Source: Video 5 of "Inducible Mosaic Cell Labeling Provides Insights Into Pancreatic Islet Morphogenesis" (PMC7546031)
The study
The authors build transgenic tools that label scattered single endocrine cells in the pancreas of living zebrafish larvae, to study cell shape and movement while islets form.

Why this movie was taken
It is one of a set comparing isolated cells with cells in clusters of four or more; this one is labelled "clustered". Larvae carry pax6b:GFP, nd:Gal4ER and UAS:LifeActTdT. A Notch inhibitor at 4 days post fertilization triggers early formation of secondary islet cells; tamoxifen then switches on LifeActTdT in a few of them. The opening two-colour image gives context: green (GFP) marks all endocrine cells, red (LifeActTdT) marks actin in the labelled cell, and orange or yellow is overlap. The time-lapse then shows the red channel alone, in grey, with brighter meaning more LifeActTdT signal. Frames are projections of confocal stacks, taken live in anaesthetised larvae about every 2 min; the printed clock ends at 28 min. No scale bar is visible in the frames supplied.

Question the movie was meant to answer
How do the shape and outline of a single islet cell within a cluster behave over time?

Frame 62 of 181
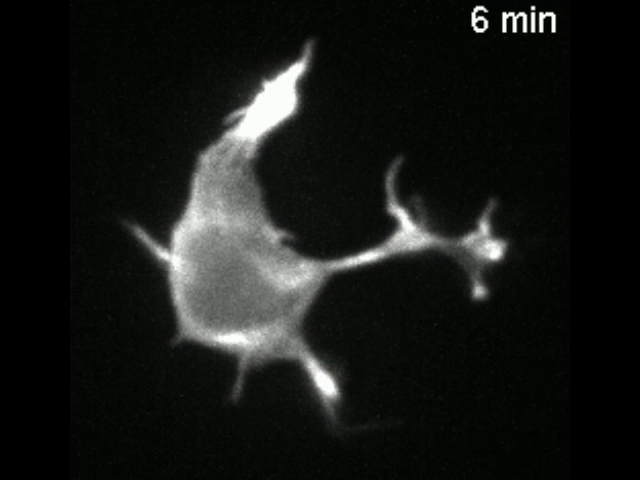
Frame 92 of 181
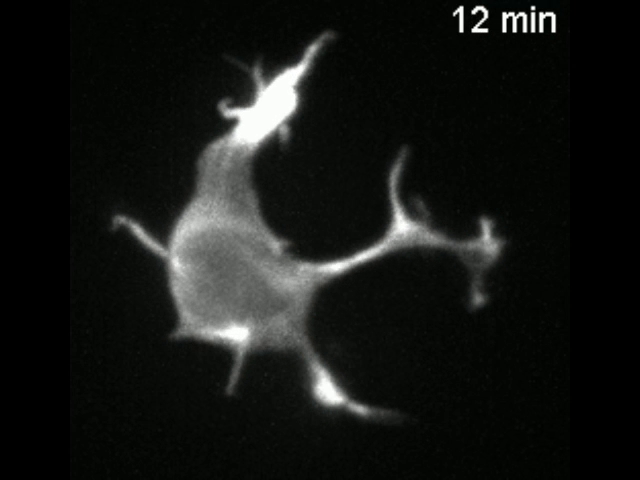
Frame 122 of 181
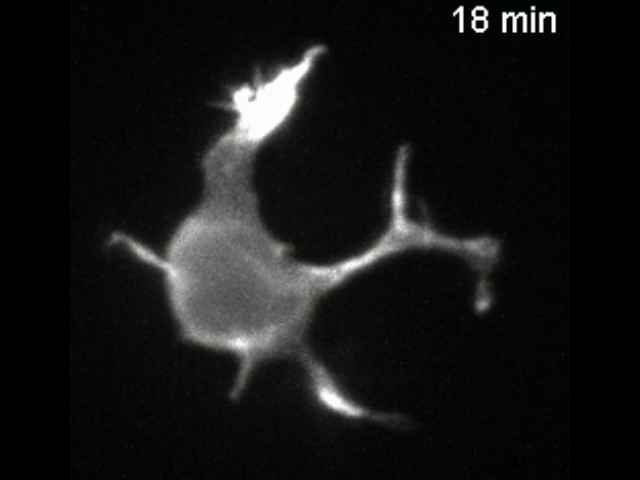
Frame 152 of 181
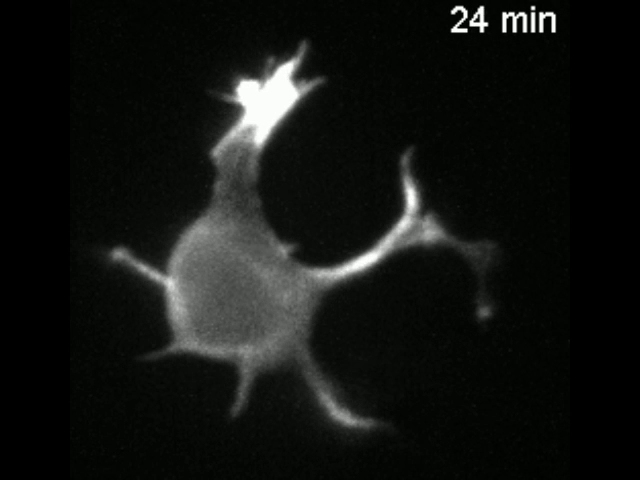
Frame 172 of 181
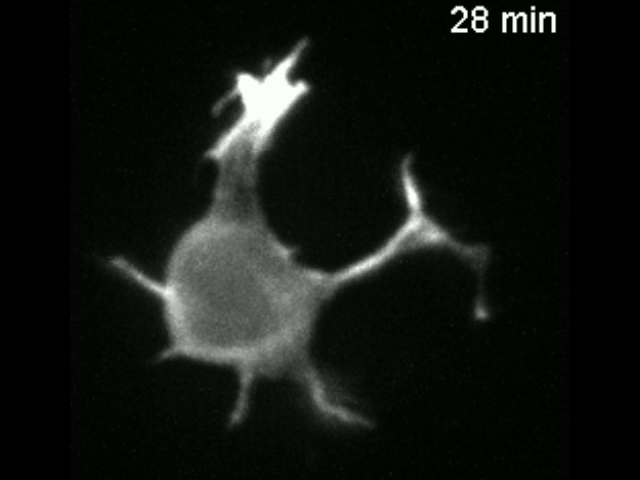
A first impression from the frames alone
The body rounds while the arm thins to a neck but keeps its actin-rich end, giving a bottle-like cell. Seen: between about 12 and 24 min the body goes from elongated to nearly round. The arm's neck narrows and its LifeActTdT dims, yet the arm end stays in place, very bright and covered in filaments. Established: cells leaving an epithelium can hold a narrow actin-rich attachment while the body rounds, cells entering mitosis round up while keeping thin processes, and moving cells draw the soma away from an arm. Inference: because these cells were induced from progenitors by Notch inhibition, the arm end could be a remaining attachment or apical domain, with the body settling into the islet. Mitotic rounding, the start of arm retraction, or squeezing by unseen neighbours would look the same. Rounding of a cell already in a cluster is not mentioned in the background.

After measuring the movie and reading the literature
Islet cell body rounds while arm thins
In one living zebrafish islet cell, over about 16 minutes the base of a broad arm narrowed to a dim waist and the cell body became rounder while the actin-rich arm end stayed nearly in place; what causes this cannot be read from the movie.

A newly formed islet cell in a zebrafish larva, already in a cluster, carries a broad arm ending in a dense cap of actin. The first reader said that the body rounds and the arm's base thins to a dim neck while the capped end stays. In this one cell that is correct. It was seen in 1 of 4 movies.

The tests that would name a cause cannot be run here: no 3D stacks, no film of the neighbours, no myosin, membrane, duct or polarity marker. One test that could be run went against my first account. Arm loss and body gain match from 12 to 28 min, but not from 6 to 28 min (-2,102 against +643 pixels), at every threshold and boundary tried. Flow of cytoplasm from arm to body is therefore not shown.

What is seen: among 15 time points, aspect ratio holds near 1.55-1.6 until 10 min, then falls to 1.15. A second body definition gives a smaller fall, about 1.3-1.4 to 1.15-1.17, and a small opening shows none because it keeps the arm. Neck width falls by a quarter to a third in four rows. Its brightness relative to the body halves, so bleaching does not explain it. The arm end shifts little, but is saturated. The body centre moves about half a micrometre.

Ordinary motile shape change is the simplest account, at about 0.45. Movie 3 goes from compact to elongated and back over a similar range; Movie 4 stays elongated and Movie 2 compact. Thus 0 of 3 repeat it, and 28 min cannot show that it lasts.

Neighbours may mould the arm, which lies among bright endocrine cells at the start. Rotation is not excluded: the arm end sits at another depth, the left spike shifts and total projected area falls. Mitosis is unlikely, with no division and active filopodia, although the edge does brighten relative to the centre. A leftover duct attachment cannot be tested. The same laboratory reported actin enrichment at such attachments and a narrow protrusion on a departing cell (PMC5818004), so it too would be a known kind of event.

The paper prints this cell in Fig. S8C and marks only protrusions; Fig. 9 and S9-S11 concern other cells and their contacts. What remains new is a timed description of one cell, with its cause open, so interest is low.

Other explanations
1) Moulding by neighbours, about 0.2. For: at the opening image the arm lies over or between bright GFP+ cells and its concave side follows one. Untested: green was not recorded over time. May combine with the best explanation.

2) Rotation, tilt or depth change, about 0.17. For: Fig. 7D rotated view puts the arm end at another depth than the body; total arm+body projected area falls from 23,842 (6 min) to 22,383 px (28 min) rather than being conserved. Against: the right arm and arm end shift by only a few pixels per frame. The left spike does shift, by about 18 px downward in total, as some rotation or body movement would give. I withdraw my earlier argument that edge-on turning should brighten the neck: the paper's S9 and S10 are maximum projections, and that argument needs summed ones.

3) Remaining duct or apical attachment (first reader), about 0.1. For: PMC5818004 reports actin enrichment where emerging cells touch the duct. Against: no duct or polarity marker; the end lies over the green cluster and keeps many filopodia.

4) Mitotic rounding, about 0.05. For: the edge/centre ratio rises, left 1.51 at 10-12 min to 2.25, right 0.87 at 0 min to 1.45; late left values may include a spike base. This weakens my earlier dismissal. Against: no division in the movie; the basal bright patch fades from 203 to 142; filopodia stay active.

5) Bleaching or threshold artefact, about 0.03. Against: half-maximum width and body-normalised brightness both fall.

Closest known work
Nearest: PMC5818004 (opened), same lab and induction. It reports shape changes of endocrine cells, rounded early beta cells within the duct, a narrow protrusion on a cell leaving it, actin enrichment at the duct attachment, and circularity and solidity measured in time-lapse frames with time points pooled. Left as new: only the timed description, in 1 clustered cell, of body rounding with arm narrowing beside a near-fixed actin-rich end.
PMC7546031 (source, opened): prints the event in Fig. S8C without comment.
PMC9352765 (opened, selected passages): mouse endocrine egression, front-domain polarity, and a citation for PI3K-dependent apical narrowing; no such single-cell event in the passages read.
PMC3062553 (not opened, search abstract only): soma translocation in migrating neurons; analogy only.

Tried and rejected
Arm-to-body transfer from equal areas: rejected as start-dependent. A 20-px opening: no rounding, because arm and body stay joined. First cross-movie script: no output, rewritten. Half-maximum widths below row 230, and the row 150 and 190 values at the end of the first width script: unreliable; replaced by a check. Arm-end brightness: saturated. Edge/centre test against mitosis: came out the other way. Four searches on delamination, apical narrowing and lineage gave no closer match.

